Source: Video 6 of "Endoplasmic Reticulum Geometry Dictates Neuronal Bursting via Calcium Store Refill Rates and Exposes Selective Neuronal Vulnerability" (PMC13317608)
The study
The authors change the shape of the endoplasmic reticulum (ER) in cortical neurons derived from human induced pluripotent stem cells (NGN2 iNeurons), and test what this does to calcium handling and activity.

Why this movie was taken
It follows calcium inside the ER after the ER store was emptied with BTP2 (10 µM, 20 min; blocks ORAI1, a channel for calcium entry from outside the cell) and the drug was washed out. Left panel, "ER-Ca2+": the ER calcium sensor ER-GCaMP6-150, in false colour (no colour scale given; the sensor is brighter when ER calcium is higher). Right panel, "RTN3a-Halo": same field, grey, showing which cells carry RTN3a-Halo (labelled with JF646), an ER membrane protein overexpressed in only some cells to perturb ER shape; cells without it serve as controls. Live confocal imaging; the methods give 1.13 Hz and a 40× objective for these cultures. Clock in min:s, 00:00 to 15:49 in the usable frames. Scale bar 20 µm.

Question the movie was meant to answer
How does the ER calcium signal behave over time after washout in cells with and without RTN3a-Halo?

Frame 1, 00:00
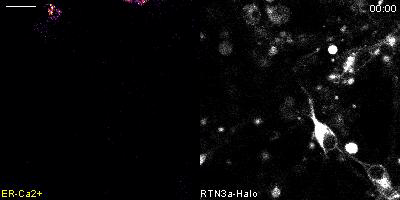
These neurons hold calcium in the ER, one membrane network running from the nuclear envelope through the soma into the neurites. SERCA pumps load the lumen from the cytosol, while leak and the IP3 and ryanodine receptors let calcium out. When the store falls, STIM proteins in the ER membrane normally sense the loss and open ORAI1 at ER-plasma membrane contacts, so calcium enters and SERCA can refill the store. BTP2 blocked that entry, leaving leak to drain the ER; washout should now permit refilling. RTN3a is a reticulon, whose hairpins are known to curve ER membrane and favour tubules, so the test is whether cells with excess RTN3a refill differently from their neighbours.

At this moment most stores appear depleted: ER-GCaMP6-150 is almost dark across the field, including over the RTN3a-Halo neurons, with clear signal only in a couple of cells at the upper edge. Those cells may have kept or regained calcium, or simply express more sensor; darkness alone cannot separate an empty ER from low sensor expression. RTN3a-Halo strongly fills the soma and a process of one central neuron, surrounds its dark nucleus, and marks a second neuron beyond it. Fainter somata nearby are less certain controls, as their weak signal could be low expression or background.

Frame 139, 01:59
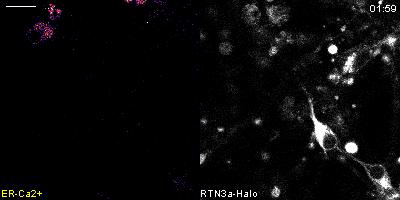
One neuron near the upper edge is refilling its ER. Its ER-GCaMP6-150 signal is barely detectable at first but already creeping up: it more than doubles over the first minute, then climbs faster until by 01:59 it fills the soma around a dark gap, probably the nucleus. Two minutes is too short for new sensor to explain this, and the steady RTN3a-Halo image argues against a focus shift, so luminal calcium is probably rising. The likely route is renewed ORAI1 entry feeding SERCA, although other entry channels could contribute. The accelerating start may be partly optical, because the low-affinity sensor and the display's dark cutoff both hide the earliest refilling.

This neuron shows little RTN3a-Halo, so it is a likely control. The brighter cell beside it stays flat; its speckle overlaps a round body that also shows in the RTN3a-Halo image, so it may not report a working store at all. The strongly RTN3a-positive central neuron stays dark. Its partner gains a faint speckle over its soma, so its store has probably begun to refill too, but from a far lower level. A neuron with only a faint RTN3a-Halo outline at the opposite end of the upper edge also brightens slightly. One strong early responder cannot yet establish an RTN3a effect.

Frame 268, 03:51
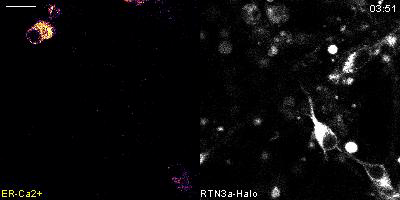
The control neuron keeps loading its ER. ER-GCaMP6-150 rises steeply through almost the whole interval and has only begun to slow by 03:51, when about a fifth of its soma has reached the display's upper limit. Signal now fills the perinuclear ER and outlines the dark centre with a thin rim. This confirms that the gap is the nucleus, and the rim fits the nuclear envelope, whose lumen is continuous with the ER. SERCA uptake is clearly outpacing leak. Uptake would be expected to slow as STIM-ORAI1 entry shuts down on refilling, but the display limit could produce the same bend, so the frames cannot show that feedback.

The second RTN3a-Halo neuron is refilling too: its speckle grows several-fold from the trace present at 01:59 into weak, patchy signal in its RTN3a-rich soma. RTN3a therefore does not abolish refilling here, but at 03:51 this cell has only reached the level the control passed more than two minutes earlier. Slower entry or uptake could explain this, as could lower sensor expression, which keeps early calcium gains below detection. The strongly positive central neuron remains almost dark, while the faintly outlined neuron at the upper edge keeps brightening slowly. The bright cell beside the control fluctuates without a sustained rise.

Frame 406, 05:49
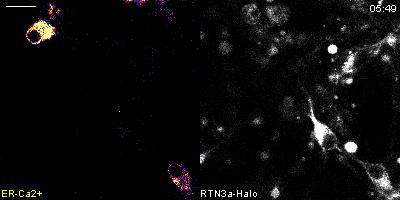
The second RTN3a-Halo neuron is now clearly refilling its ER. Its ER-GCaMP6-150 signal more than doubles, with the nuclear outline emerging around 04:50 and a thin nuclear envelope rim visible by 05:49. Signal is strongest beside the nucleus, where RTN3a-Halo is also dense; this may simply mean more ER there, not a higher calcium concentration. The rim follows the perinuclear network, as it did in the control. This fits calcium reaching the envelope through one lumen, so excess RTN3a has not visibly cut it off from refilling.

The control neuron is still filling: its nuclear rim brightens markedly and becomes nearly continuous, and about half of its soma reaches the display limit, so its true level can no longer be followed well. The RTN3a neuron remains dimmer and patchy after a longer climb, which suggests slower loading, although unequal sensor expression remains possible.

The central RTN3a neuron has begun to respond as well. A very faint signal appears over its RTN3a-rich soma from about four minutes and strengthens, so the most heavily labelled cell also seems to regain some ER calcium. A soft-edged, weakly labelled cell between the control and the RTN3a-rich clump starts to brighten, and the faintly outlined neuron at the upper edge continues to. Refilling is therefore spreading to more cells, with very different timing.

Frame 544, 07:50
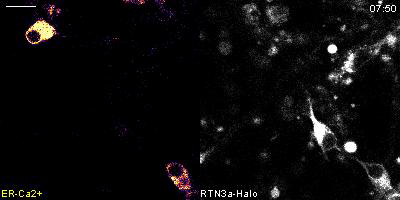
The second RTN3a-Halo neuron is still loading its ER. ER-GCaMP6-150 rises by about half across the soma, and the nuclear envelope, a broken outline at 05:49, brightens gradually into a more continuous rim. Signal also spreads from the dense patch beside the nucleus through more of the perinuclear ER. Uptake therefore still exceeds leak here. The prolonged climb supports slow refilling more than low sensor expression alone, since fewer sensors would dim the signal without by themselves stretching its time course. Weaker calcium entry, slower SERCA uptake or greater leak could each be responsible.

The control neuron's soma gains little and is mostly at the display limit, so its store is either near steady state or still rising unseen. That ceiling makes the remaining gap between the two cells unmeasurable.

Slow refilling is not confined to cells with excess RTN3a. A second neuron with almost no RTN3a-Halo, lying directly against the control and partly beneath the scale bar, only now begins to show weak signal, and the soft-edged weakly labelled cell more than doubles. The central RTN3a neuron strengthens slightly, still very dim, and faint signal is growing around the irregular RTN3a-rich clump, which flanks a dark nucleus and probably belongs to a third RTN3a-positive neuron.

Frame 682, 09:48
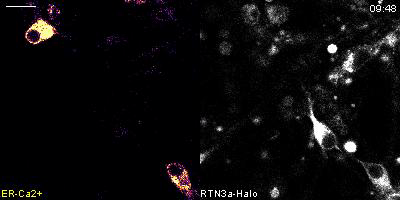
The second RTN3a-Halo neuron is still refilling its ER, but more slowly. Its ER-GCaMP6-150 signal fluctuates from frame to frame, yet its soma gains roughly a fifth between 07:50 and 09:48, and its nuclear rim brightens slightly. Uptake still exceeds leak, by a shrinking margin. Because much of this soma lies below the display ceiling, the slowing is more informative here than in the control, which stays near uniformly bright. The dimmer level could mean a lower store or simply less sensor; the images cannot separate these.

The unlabelled neuron pressed against the control is now plainly loading: its signal nearly doubles, forming a weak band of ER beside a dark oval that is probably its nucleus. This is a second cell with little RTN3a-Halo, and it lags well behind even the second RTN3a-Halo neuron. Time since washout and RTN3a level therefore do not alone set when a store refills; washout at each cell, entry capacity or sensor amount may also matter.

The central RTN3a neuron gains a little over its soma, so it too is refilling or at least rising into the visible range. Signal around the irregular RTN3a-rich clump also grows, and the soft-edged cell continues to rise more slowly.

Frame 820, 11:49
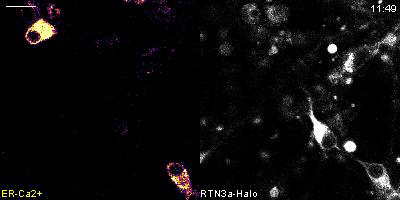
The second RTN3a-Halo neuron is approaching a steady ER calcium level: ER-GCaMP6-150 flickers across the perinuclear ER and nuclear rim, but its soma still gains several percent by 11:49. The successive gains since 07:50 are shrinking, as expected when SERCA uptake closes on leak. SERCA must still be working to offset leak, but the frames cannot show whether ORAI1 entry has shut down. The control neuron stays near the display ceiling, so its apparent plateau could hide further loading.

Other stores are at different stages. The unlabelled neuron against the control keeps loading, its ER band brightening by about four tenths, and a faint envelope is emerging around its dark nucleus. Signal around the irregular RTN3a-rich clump grows by about half. The central RTN3a neuron and the soft-edged weakly labelled cell have nearly stopped rising, at very dim levels. Either their stores balance at low calcium or they carry too little sensor to report more.

Late or dim refilling therefore occurs in both strongly and weakly labelled cells, and does not by itself indicate an RTN3a effect.

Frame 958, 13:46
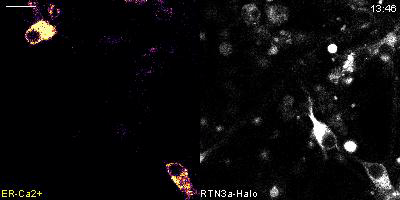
The two brightest stores are now close to a plateau, with only a very small further gain in the second RTN3a-Halo neuron. Its ER-GCaMP6-150 stays patchy and flickers around a nearly constant mean. If excess RTN3a merely slowed the approach to a normal calcium level, this cell should eventually catch up with the control. Its dimmer plateau therefore suggests a lower balance between SERCA uptake and leak, or simply less sensor. The nuclear rim keeps its average brightness, so the small gaps seen in single frames are detection noise and do not indicate calcium loss from the nuclear envelope.

Two slower stores are still loading. The unlabelled neuron against the control brightens by about a fifth, and so does the signal around the irregular RTN3a-rich clump. One has almost no RTN3a-Halo and the other is rich in it, yet both have taken far longer than the control. The central RTN3a neuron, the soft-edged cell and the faintly outlined neuron at the upper edge hold steady at dim levels. Refilling has thus reached at least seven cells with a wide spread of timing, and that spread within the weakly labelled cells makes it hard to assign the control's lead to lack of RTN3a.

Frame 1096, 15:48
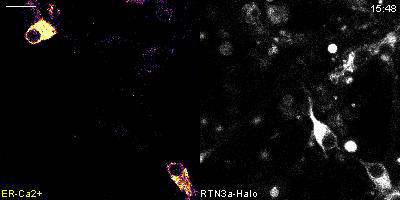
Most stores end the movie at a plateau, with SERCA uptake and leak apparently balanced. ER-GCaMP6-150 shows no measurable net gain in the second RTN3a-Halo neuron, which stays patchy and dimmer, and almost none in the control near its display ceiling. Both nuclear rims persist. The central RTN3a neuron keeps its faint, steady signal. The two late stores, in the unlabelled neuron against the control and around the irregular RTN3a-rich clump, gain only a few percent, so they too are now levelling off.

Across the movie, the control refilled first, reaching half its final displayed level by about 03:15, although display saturation makes that early. The second RTN3a-Halo neuron reached half at about 06:10, was still rising until about twelve minutes and settled dimmer. The central RTN3a neuron passed half at a similar time but at a far lower level, and the third RTN3a-rich cell did so near ten minutes. This fits excess RTN3a hampering refilling, perhaps through altered ER-plasma membrane contacts or SERCA uptake, but that is a guess. The unlabelled neuron against the control also took nearly ten minutes, so unlabelled cells span the whole range. Testing it would need more cells and each sensor's calcium-saturated signal.

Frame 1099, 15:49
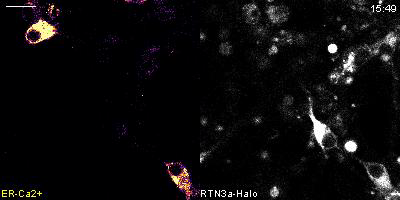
The ER stores do not visibly change over this last second, as expected for a lumen whose calcium has been shifting over minutes and now sits near a balance between SERCA uptake and leak. The control neuron stays near the display ceiling, and the dimmer RTN3a-Halo neuron keeps its patchy perinuclear signal and nuclear rim.

The small rearrangements of ER-GCaMP6-150 speckle in that RTN3a neuron, and around the irregular RTN3a-rich clump, show how much the signal varies between adjacent frames. They are better read as detection noise than as calcium release or uptake. Averaged over that noise, the RTN3a neuron's signal kept rising until about twelve minutes and has been flat since, so only the last few minutes count as its plateau. The unlabelled neuron against the control still shows its weak ER band. The central RTN3a neuron's faint signal lies over its soma, where it has grown since about four minutes, so it is real sensor signal; whether its low level reflects a low store or little sensor remains unresolved.

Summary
Neurons store calcium in the ER lumen, where SERCA uptake balances leak and release. In cortical neurons store-operated entry is active even at rest (PMC5735122), so blocking it lets stores run down and washout should let them refill. At 00:00, after BTP2, ER-GCaMP6-150 is almost dark except in cells at the upper edge, fitting depleted stores, although low sensor expression also gives darkness.

A likely control neuron with little RTN3a-Halo refills first: its signal creeps up from the start, rises steeply from about 01:20 to 04:00, then runs into the display ceiling. One RTN3a-Halo neuron shows a trace by 01:59, reaches half its final level at about 06:10, and rises ever more slowly until about 12:00 before holding a dimmer, patchy level. The most strongly labelled neuron, at the centre, brightens from about four to ten minutes and stays very dim. Two stores load later still, both reaching half near ten minutes: an unlabelled neuron pressed against the control, and an irregular RTN3a-rich cell. By 15:49 uptake and leak are probably near balance in most of them.

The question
The movie answers this partly. ER calcium recovers in cells with and without RTN3a-Halo. The clearest pair shows the control far ahead: it is already bright at 03:51, when the RTN3a neuron is only weakly visible, and the difference in brightness persists to the end. Parts of the two cells that end equally bright still differ in half-time, about 4 against 6.5 minutes, so sensor amount alone does not explain the lag. All three RTN3a-positive cells reach half only after about six to ten minutes. This fits slower, perhaps lower, refilling with excess RTN3a. It does not establish the cause, because weakly labelled cells range from about three to ten minutes: the unlabelled neighbour of the control is slower than the main RTN3a responder. Cells are few, sensor levels are unknown, and saturation hides the control's true plateau.

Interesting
First, two touching neurons with little RTN3a-Halo differ by about six minutes in half-time. Same field and same washout did not give the same refilling, so entry capacity, drug retention or health probably vary between cells. I am confident of the difference, not its cause. Plotting half-time against RTN3a-Halo across many cells, with each cell's calcium-saturated signal measured, would show whether RTN3a explains more than this background spread.

Second, the control's signal accelerates over its first two minutes. Residual BTP2 may delay entry, or the low-affinity sensor and the display's dark cutoff may hide early filling. I am confident of the acceleration, not its cause. Imaging cytosolic calcium alongside, and timing washout with calcium-free medium followed by calcium re-addition, would separate these.

Third, the RTN3a neuron's nuclear envelope brightens along with its perinuclear ER, trailing it by about a minute, and the control's rim trails similarly. This suggests the envelope's lumen still fills normally relative to the soma despite excess RTN3a. Confidence is moderate, since the thin rim may only cross the display cutoff later, and local uptake could fill it independently. Photobleaching a luminal marker in the envelope and watching recovery would test continuity.

